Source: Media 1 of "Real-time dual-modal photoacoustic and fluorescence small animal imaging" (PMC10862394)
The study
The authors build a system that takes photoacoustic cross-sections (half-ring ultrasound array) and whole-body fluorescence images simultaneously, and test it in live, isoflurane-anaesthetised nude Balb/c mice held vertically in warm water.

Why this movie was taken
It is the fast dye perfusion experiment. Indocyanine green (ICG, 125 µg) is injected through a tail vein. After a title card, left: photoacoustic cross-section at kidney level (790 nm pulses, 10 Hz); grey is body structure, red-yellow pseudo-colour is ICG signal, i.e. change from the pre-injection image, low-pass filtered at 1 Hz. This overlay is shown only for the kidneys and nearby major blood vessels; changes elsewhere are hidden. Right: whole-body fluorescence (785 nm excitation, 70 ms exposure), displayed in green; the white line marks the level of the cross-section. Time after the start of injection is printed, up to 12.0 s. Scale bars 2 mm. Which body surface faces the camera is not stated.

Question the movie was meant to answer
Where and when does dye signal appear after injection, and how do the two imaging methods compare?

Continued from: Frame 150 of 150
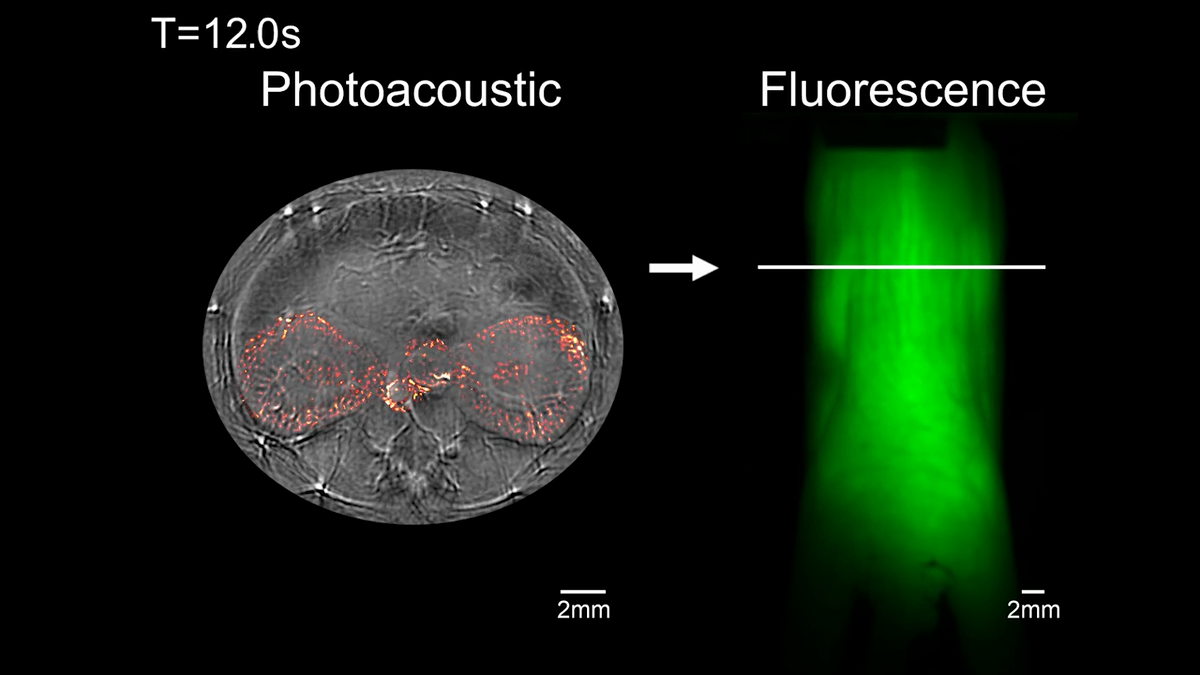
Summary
The circulation carried ICG, probably as a plasma tracer, from the tail vein to the heart and lungs, then through arteries to the kidneys and body wall. Fluorescence reached the tail base by 1.5 s and the pelvis by 1.9 s, and a faint band reached the kidney plane at about 2.1 s. The putative caudal vena cava labelled there at about 2.5 s. Fluorescence then rose at the cranial end from 3.4 s, probably in the lungs, because its two lobes pulsed about every 0.4 s as breathing would make them.

At 4.7–5.3 s the trunk brightened from its cranial end toward the tail and the putative aorta labelled, edge first and then lumen, consistent with arterial return. A curved band in one kidney, probably arcuate-level vessels, filled from about 5.7 s and lost most of its signal by about 8 s, while both cortices gained signal, highest at about 7.3–8.5 s. Cortical signal then thinned but did not vanish.

Fluorescence over the hips and rump kept rising slowly, then nearly levelled off. From 11 s the aortic edge and, weakly, both kidneys regained signal, probably through recirculation. Hepatic clearance was not tested.

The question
The movie answers this partly. The order is clear: tail and pelvis (1.5–1.9 s, frame 49), vena cava (about 2.5 s, frame 68), aorta (4.8–5.3 s, frames 81 and 83), renal branches (from about 5.7 s, frame 99) and cortex (about 6.3–8.5 s, frames 99 and 118). Vessel identities are inferred from anatomy and timing.

Photoacoustics separated deep vein, artery and renal zones, but only in one plane and within the displayed regions; noise, pulsation and 1 Hz filtering blur exact onsets. Fluorescence followed dye along the body and showed the reversal of direction, but gave only a faint, blurred sign of the vena cava at kidney level and blended deep organs with muscle and skin. Its display scale also changed during arterial arrival (4.3–5.3 s), so brightness cannot be compared across those frames. One injection without calibrated intensity curves cannot give a quantitative comparison.

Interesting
1. The vena cava labelled about 2.3–2.6 s before the aorta in the same plane, which could index heart–lung transit. The order is fairly certain, the interval less so. Lung transit alone takes about 0.75 s in other mice (PMC7921594), so the interval must also include vessels, heart chambers, dispersion and filtering. Testing: unfiltered lumen curves with ECG, while altering cardiac output.

2. The vena cava lumen filled patchily, and a streak along its dorsal side outlasted the rest and lengthened again with the late aortic rise. Dyed pelvic blood may stream beside undyed blood, or the late streak may be a renal artery passing behind the vein. Confidence is low, because reconstruction can break up a uniform lumen. Testing: Doppler ultrasound, neighbouring photoacoustic planes, and a uniform dye-filled tube phantom.

3. One kidney's lateral rim kept its signal to 12.0 s while the cortical rows thinned. This could mean slower local outflow or dyed capsular vessels. Persistence is clear, and slow drift is unlikely because the kidney outlines stayed still, but a baseline or reconstruction effect at the border remains possible. Testing: saline injection, a second absorption wavelength, and histology with a perfused vascular label.

